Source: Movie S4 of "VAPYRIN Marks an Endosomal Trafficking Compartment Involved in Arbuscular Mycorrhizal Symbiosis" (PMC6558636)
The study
VAPYRIN is needed for arbuscular mycorrhizal fungi to live inside root cells. Earlier work found it on small subcellular structures of unknown identity (Vapyrin-bodies). The authors co-express tagged VAPYRIN with markers of known compartments and compare where the two signals lie.

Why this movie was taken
It is one of a series testing different markers. Nicotiana benthamiana leaves were infiltrated with Agrobacterium to express both proteins transiently and imaged 2-5 days later by confocal microscopy. Green is VAPYRIN-GFP; red is mCherry-RabC1, a marker for post-Golgi endosomal elements. Yellow is where both signals overlap in the image. The two channels were recorded sequentially. One merged panel, 41 frames; the printed clock runs from 00:00 to 01:43 (apparently min:s, about 2.6 s per frame). The lower part of the last frame is blank. The scale bar has no printed value (10 µm in the related still figures).

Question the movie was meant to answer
How are the VAPYRIN-GFP and mCherry-RabC1 signals distributed relative to each other, and how does this behave over time?

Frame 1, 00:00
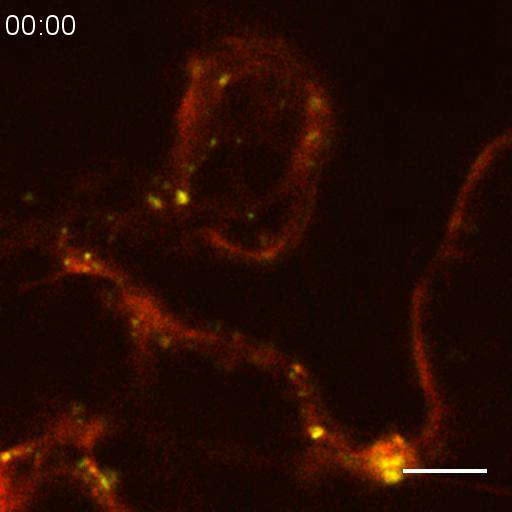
These are probably leaf epidermal cells, in which a large vacuole (dark here) presses the cytoplasm into a thin cortical layer and strands. In such cells, actin and myosin normally carry organelles along these routes. RabC1 is a small GTPase; Rabs generally cycle between a membrane-bound GTP form and a soluble GDP form, so a marker like this can label both endosomal elements and cytosol. VAPYRIN combines an MSP domain, related to that of membrane-tethering VAP proteins but predicted to bind differently, with ankyrin repeats that bind partner proteins [PMC9445082]. No fungus is involved here, so the test is which compartment VAPYRIN joins when both proteins are overexpressed, and whether the two stay together as bodies move.

At this moment mCherry-RabC1 fills the strands and the cytoplasmic loop diffusely, probably its soluble pool, while VAPYRIN-GFP is mostly confined to puncta. The brightest bodies, beside the loop, along the central strand and in the large cluster where strands meet, carry both signals, which suggests a shared compartment. The small, faint bodies within the loop carry both too, in not very different proportions. Overlap is still not uniform: some puncta in the central strand are RabC1-richer, and one in the neighbouring region is VAPYRIN-rich. Because the channels were recorded sequentially, a fast body could appear split. One frame cannot separate a shared membrane from close neighbours; joint movement would be stronger evidence.

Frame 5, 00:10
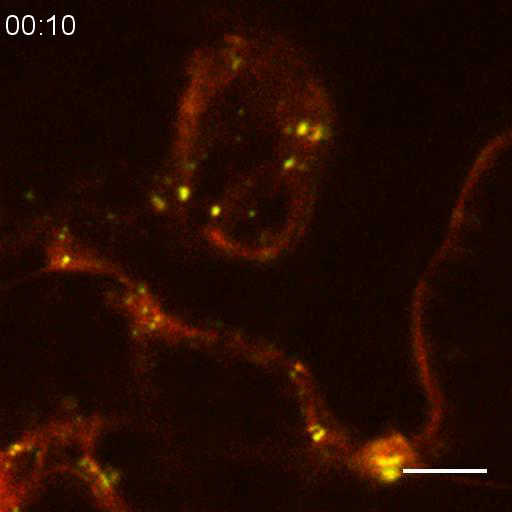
The bodies carrying both proteins are now being transported together, the joint movement the first frame could not show. One dual-labelled body leaves the side of the loop and crosses its interior along a faint cytoplasmic strand, slowing near the loop's open end. If the scale bar is 10 µm, it averages a little over 1 µm/s and nearly 2 µm/s in its fastest step. That pace fits myosin XI carrying cargo along actin, but inert protein bodies expressed in N. benthamiana cells move about as fast as Golgi stacks and peroxisomes [PMC4591342], so speed alone does not show that this body has its own motor. A second dual-labelled body moves down to the same strand but stalls near its entrance. Behind them, another creeps about 3 µm down the loop's side, brightening until it resolves into an adjacent pair.

VAPYRIN-GFP and mCherry-RabC1 stay superimposed even in the fastest step, so the sequential recording is not visibly splitting moving bodies here, and a shared or tightly coupled compartment is more likely than chance proximity. The bright body and its dimmer neighbour beside the loop's open end hardly move, nor does a small dim body inside the loop; these may be paused or tethered. Another small dim body apparently jumps nearly 4 µm in one frame, if it is the same one. Dual-labelled puncta collect in the central strand's widening. Near the large cluster, one bright dual-labelled spot resolves into two bodies about 1 µm apart.

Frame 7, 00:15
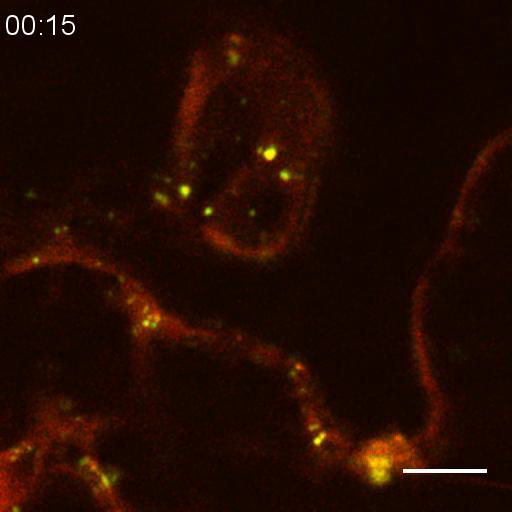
Transport along the loop is intermittent, and a body that had been creeping now breaks into a run. The brightest dual-labelled body leaves the loop's side and moves inward, speeding up from about 0.6 to 1.2 µm/s (if the bar is 10 µm) with a small satellite just ahead. Its slow creep before this was probably a weakly engaged phase, ending when myosin took hold of an active actin track. Its RabC1-richer partner follows at first but is no longer distinct; it may overlap the bright body, have fused, or have left the focal plane.

VAPYRIN-GFP and mCherry-RabC1 accelerate together, further supporting a shared or coupled compartment. The earlier traveller now barely advances at the loop's open end, while the stalled body creeps and the small dim body stays put.

At the far end of the central strand, cytoplasm carrying soluble RabC1 spreads outward, thickening the strand as a dual-labelled body moves the same way, which suggests bulk streaming alongside transport of single bodies. The large cluster shifts slightly but holds together.

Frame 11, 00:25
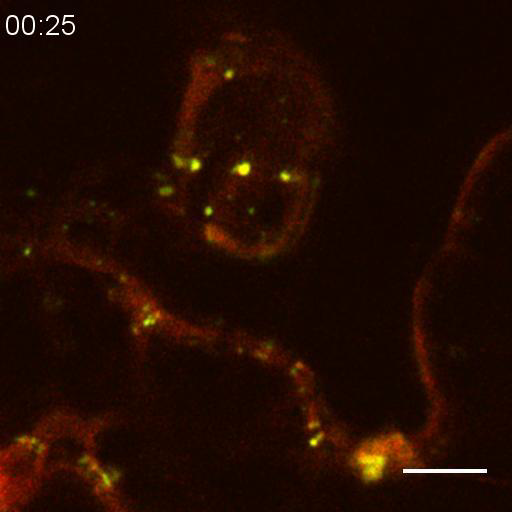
Motility here looks stop-and-go, with neighbouring bodies switching state independently. The brightest dual-labelled body makes one fast step, about 1 µm/s if the bar is 10 µm, then nearly halts inside the loop, its satellite still leading. A body beside the loop's open end does the reverse, creeping and then jumping at a similar speed next to a dimmer body that has just become distinct. Such switching fits intermittent myosin engagement better than uniform streaming. Both proteins stay superimposed through runs and pauses. The small dim body inside the loop, which carries both proteins too, remains put, so having both is not enough to make a body move.

At the loop's top, a dual-labelled body that had been travelling up the loop reverses and creeps back by nearly 2 µm, so movement is bidirectional, as expected if actin tracks of both polarities are present or if the body changes track. Near the large cluster, the two bodies that came from one bright spot have now drawn about 2 µm apart, each keeping both signals. In the cluster itself, a strongly dual-labelled lobe lies against a RabC1-richer region, so overlap is still not complete.

Dual-labelled puncta become clearer in the middle of the central strand. Its far end fades, so the earlier thickening was transient; cytoplasm may have flowed away, or the strand left focus.

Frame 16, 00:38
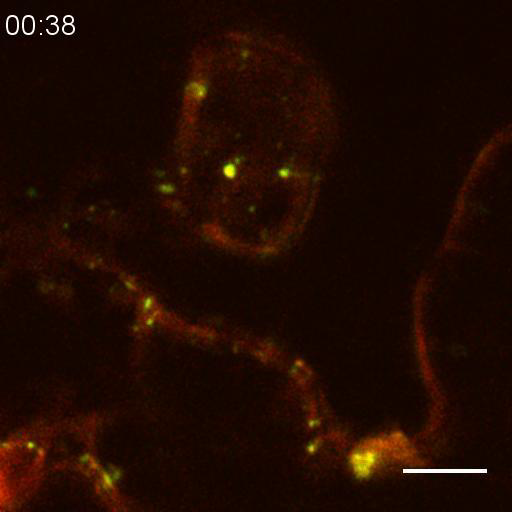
The two neighbouring bodies at the loop's open end now travel together along its side. They cover about 9 µm in 13 s (if the bar is 10 µm), starting near 1.4 µm/s, slowing to about 0.4, then speeding up again. They first separate slightly, then converge into a ring-like structure carrying both proteins. This could be docking, fusion or closely packed bodies; a vesicle with VAPYRIN at its rim is possible but barely resolved. The brighter member looks VAPYRIN-richer midway, so the two signals need not be balanced in bodies moving together.

The brightest body only creeps about 1.6 µm. Its satellite swings from leading to trailing yet stays close, which suggests a physical tether, or a body pivoting on its track, rather than two cargoes in line.

The first traveller, parked at the loop's open end since its run, slips about 2 µm outward in one step and is then lost, probably carried out of focus. In the large cluster, the VAPYRIN-rich lobe becomes more distinct from the RabC1-richer region, so overlap remains partial there.

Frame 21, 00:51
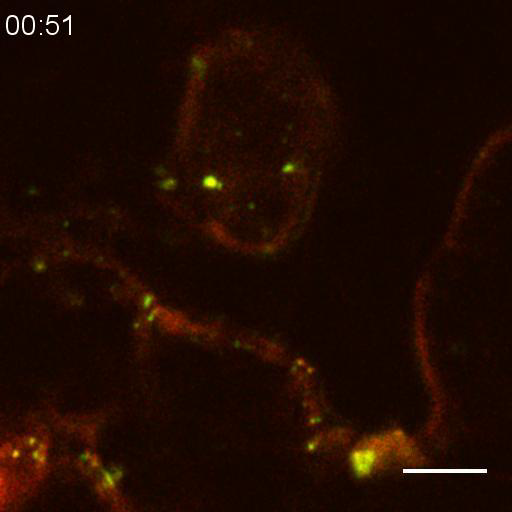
Transport in the loop has shifted from runs to slow creeping. The brightest dual-labelled body moves about 2.6 µm toward the loop's open end in 13 s (if the bar is 10 µm), roughly 0.2 µm/s, while its satellite swings around its trailing side and stays within about 1.5 µm. This strengthens the case for a linked or pivoting pair, although a shared local track is still possible.

The ring-like structure on the loop's side becomes a compact spot within one frame, then creeps about 3 µm further while dimming, probably by leaving focus. The ring was therefore transient, which favours briefly overlapping bodies over a stable VAPYRIN-rimmed vesicle.

In the central strand, diffuse RabC1 thickens beside the VAPYRIN puncta at its widening, yet those puncta barely move. Soluble RabC1 can thus redistribute without them, which suggests they are anchored. Near the strand's far end, another dual-labelled body becomes distinct and then stays put. The large cluster keeps its VAPYRIN-rich lobe.

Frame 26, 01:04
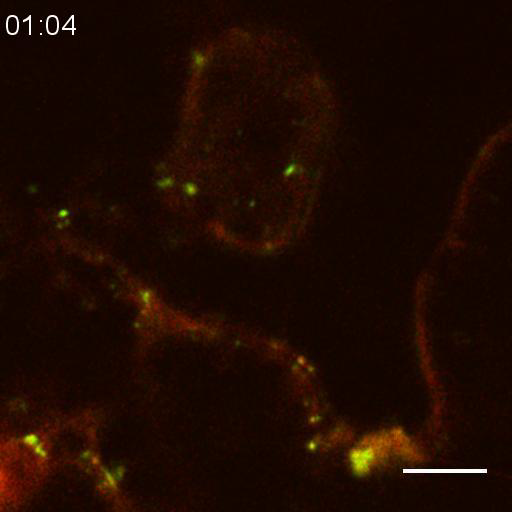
A dual-labelled body near the central strand's far end, seen earlier staying put, now starts a run. It speeds up from about 0.5 to 1.1 µm/s (if the bar is 10 µm), leaving its resting place to cross the strand's end, probably as myosin engages an actin track. Both signals move with it, though it looks VAPYRIN-richer at the end. Channel timing is an unlikely cause, since the signals stayed superimposed in faster steps; leaving RabC1-bearing neighbours behind could contribute, as small puncta lie just behind it.

In the loop, the brightest body creeps about 2.6 µm to the open end and changes abruptly there. Its satellite swings clear, about 1.5 µm away, and is then lost. In the same 5 s (00:54-00:59) the body's RabC1 signal falls by about two thirds, while VAPYRIN falls less and only then dims clearly. Clipping of the very bright VAPYRIN signal hides part of its fall, so the body leaving focus is the simplest reading. Loss of a RabC1-rich part, or release of RabC1 from the membrane, cannot be excluded.

At the central strand's widening, soluble RabC1 spreads around the puncta and into the branch, then thins. The main VAPYRIN punctum holds its place while a neighbour fades, which supports anchoring. Over the RabC1-rich mass in the neighbouring region, scattered dual-labelled puncta gather into a short, bright chain, while the large cluster stays partially overlapping.

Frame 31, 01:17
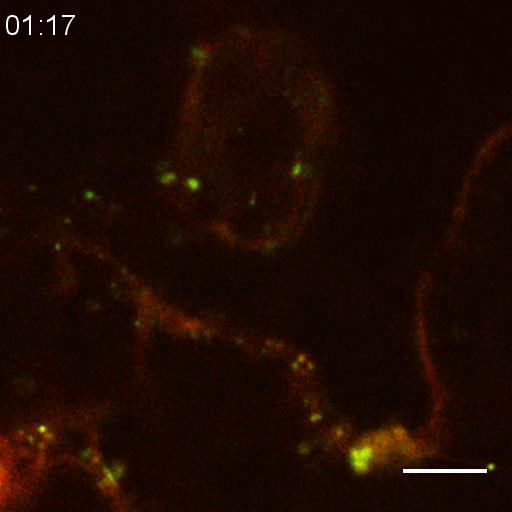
The run near the central strand's far end has ended, which again shows stop-and-go transport. The traveller covers about 3 µm in its first step (roughly 1.2 µm/s if the bar is 10 µm), slows, and then hovers within about 1 µm, probably after its motor disengages. It remains VAPYRIN-rich while nearly still, but its RabC1 signal, relative to VAPYRIN, is now about the same as in the isolated bodies of the loop. Diffuse RabC1 in most strands and the loop has also dimmed by about 40% since the start while VAPYRIN-GFP has not, so much of this VAPYRIN-rich look is probably mCherry bleaching rather than an unusual composition.

In the neighbouring region, the bright chain of dual-labelled puncta breaks up within seconds, leaving one bright body that shifts and a few dim ones. It was a brief gathering rather than a stable compartment.

At the strand's widening, the main VAPYRIN punctum fades, weakening my anchoring argument, though loss of focus is possible. A smaller one at the branch stays while diffuse RabC1 thickens farther along the strand. Closer to the large cluster, a tight group of RabC1-richer and VAPYRIN-richer puncta holds its arrangement, so close association does not mean identical composition.

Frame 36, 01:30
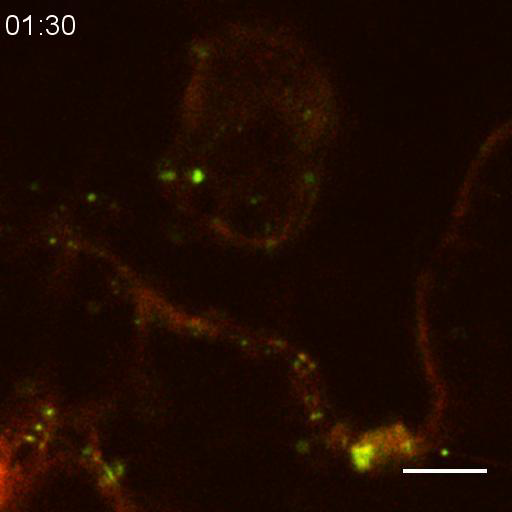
Long-range transport now leads toward the large cluster. A body carrying both proteins approaches along a faint, thin strand, covering about 5 µm in the first 5 s (roughly 1 µm/s if the bar is 10 µm). It stops a few micrometres short, backs up slightly, then edges forward: a run followed by hovering, probably as its motor lets go or loses its track. It does not join the cluster, so delivery is not shown. Its RabC1 signal relative to VAPYRIN stays roughly steady through run and hover, so the two proteins again travel as one unit.

At the cluster's edge facing this body, a second small patch bearing VAPYRIN becomes distinct within the RabC1-richer region; it could have entered focus or arrived there.

In the neighbouring region, the brightest dual-labelled body shifts about 2 µm and then hovers. Beside it, puncta again line up into a short chain; one then stays while another moves away. This supports my reading of transient gatherings, and their recurrence suggests a local strand junction or docking site.

Elsewhere motion is slow: in the loop, the bright body near the open end creeps about 1 µm, partly with the drifting field, and brightens again in VAPYRIN, which fits its earlier dimming being at least partly loss of focus. The tight mixed group and the cluster's VAPYRIN-rich lobe persist, so partial overlap is stable there.

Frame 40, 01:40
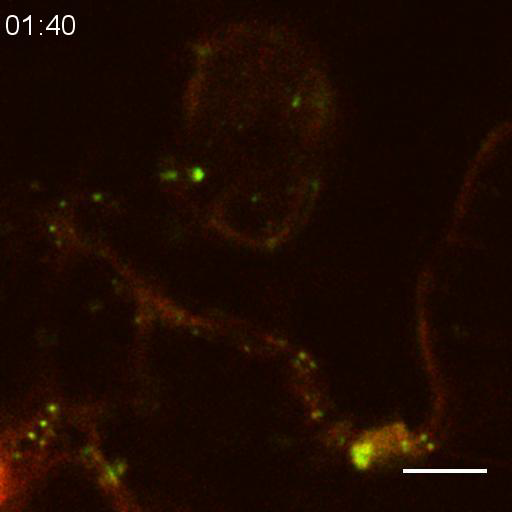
The traveller near the large cluster now reaches the cluster's edge, after hovering about 1 µm farther out. It covers roughly 2 µm in one step, about 0.7 µm/s if the bar is 10 µm, probably as its motor re-engages, then stops beside a second small punctum. This updates my note that it did not join: it arrives, still carrying both signals, but stays distinct, so docking or simple crowding fits better than fusion. The cluster's VAPYRIN-rich lobe remains beside its more RabC1-rich part.

In the neighbouring region, the short chain persists for the whole interval with its spacing nearly unchanged. My view of these gatherings as transient was too general; this one may be held by shared anchoring or a stalled track.

Elsewhere transport is slow. In the loop, a small body creeps about 2 µm at 0.2 µm/s, while the bright body near the open end is almost stationary. The small body looks VAPYRIN-rich but has about the same signal balance as the stationary one, so that look does not set moving bodies apart from still ones.

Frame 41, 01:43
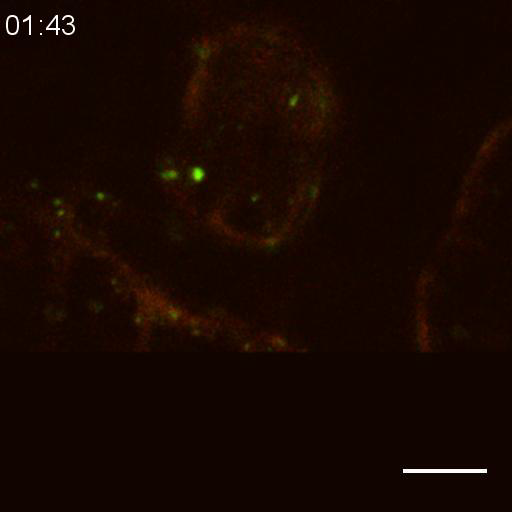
Transport is mostly paused in what was recorded, with only short local shifts. In the loop, the bright body near the open end and its neighbour stay put, and the small creeping body on the opposite side moves only about 0.4 µm (if the bar is 10 µm). Both bodies near the open end look VAPYRIN-rich, but they still carry some RabC1. Their RabC1 has weakened relative to VAPYRIN since the start, as diffuse RabC1 has across most of the field, so this is not evidence that they shed it.

At the central strand's far end, small VAPYRIN-bearing puncta rearrange by about 1-2 µm while one beside them barely moves, again suggesting independent engagement of motors. Their similar appearance leaves individual paths uncertain. At the strand's widening, a punctum carrying both signals becomes clearer within diffuse RabC1, probably by entering focus.

The large cluster and neighbouring region were not recorded in this frame, so whether the traveller stays docked is unknown. Overall, the movie supports a shared or tightly coupled compartment for many moving bodies, but the RabC1-to-VAPYRIN balance varies between some of them and a single common membrane is not proven.

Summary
In these probably epidermal cells, a large vacuole confines the cytoplasm to a cortical layer and strands. Soluble mCherry-RabC1 probably fills these, while VAPYRIN-GFP sits mainly on puncta, most also RabC1-positive (00:00). The bodies move stop-and-go, sometimes reversing (00:25), neighbours switching independently, as expected of intermittent myosin pulling along actin, though neither is labelled. If the bar is 10 µm, runs reach about 1-2 µm/s: several dual-labelled bodies run inside the loop (00:10-00:38), another leaves the central strand's far end (01:04-01:17), and one reaches the large cluster and stays distinct (01:30-01:40). Such speeds do not prove a motor on each body, since inert bodies move as fast in this species [PMC4591342]. Others stay anchored or creep. The cluster holds a compact VAPYRIN-rich lobe beside a RabC1-richer region.

RabC1 signal falls by about half in the loop and most strands while VAPYRIN-GFP stays nearly level, so bleaching of mCherry is likelier than focus change. Late "VAPYRIN-rich" bodies, including the bright loop body at 01:30-01:43, therefore need not have little RabC1. The whole field also drifts by over 1 µm, contributing to some slow creeping.

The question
The movie answers it partly. VAPYRIN-GFP is mainly punctate, mCherry-RabC1 both diffuse and punctate, and bright and faint bodies alike carry both (00:00, 00:25). The signals stay together through runs and pauses, within about 0.2 µm even in fast steps (00:10-00:38), which supports a shared or tightly coupled compartment. This is not how every marker behaves: in the study's MEMB12 movie, many VAPYRIN bodies lie beside marker puncta rather than on them. Overlap is incomplete: RabC1-richer puncta lie in the central strand and a VAPYRIN-rich one in the neighbouring region at 00:00, and RabC1-richer material persists in the large cluster (00:51, 01:30). A merged, overexpressed, diffraction-limited view cannot prove a common membrane, and the last frame omits the cluster. In colonized Medicago roots, VAPYRIN puncta did not match the Golgi, trans-Golgi or ER markers tested [PMC9445082], so the result may depend on cell type or expression.

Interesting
1. The large cluster's VAPYRIN-rich lobe moves about 3 µm and is compact and distinct by about 00:38, then persists. This could mean sorting into a subdomain or grouping of separate bodies. I am confident of the rearrangement, not its cause. Super-resolution or correlative electron microscopy, with bleaching-corrected channels, would tell.

2. Carrying both proteins does not make a body move. A small dim body in the loop and a bright one stalled there from 00:15 hardly move for a minute or more, with signal balances similar to those of the runners. The brightest body also loses about two thirds of its RabC1 signal within 5 s on reaching the loop's open end (00:54-00:59), with a smaller fall in VAPYRIN; focus loss plus clipping is the likely cause, Rab release the interesting alternative. Confidence in the lack of correlation is moderate, from few bodies. Unclipped z-stacks, tracking of many bodies, and dominant-negative RabC1 or myosin inhibition would test this.

3. The tight group of puncta at the central strand's bend keeps its place from 00:00 to 01:30, with a third punctum becoming distinct, while bodies elsewhere run. This suggests a local anchoring site, perhaps an ER or plasma-membrane contact, although VAPYRIN's MSP domain is predicted to bind differently from that of classical VAPs [PMC9445082]. I am fairly sure of the persistence; the anchor is a guess. ER and actin markers, latrunculin, and MSP-domain mutants could test it.

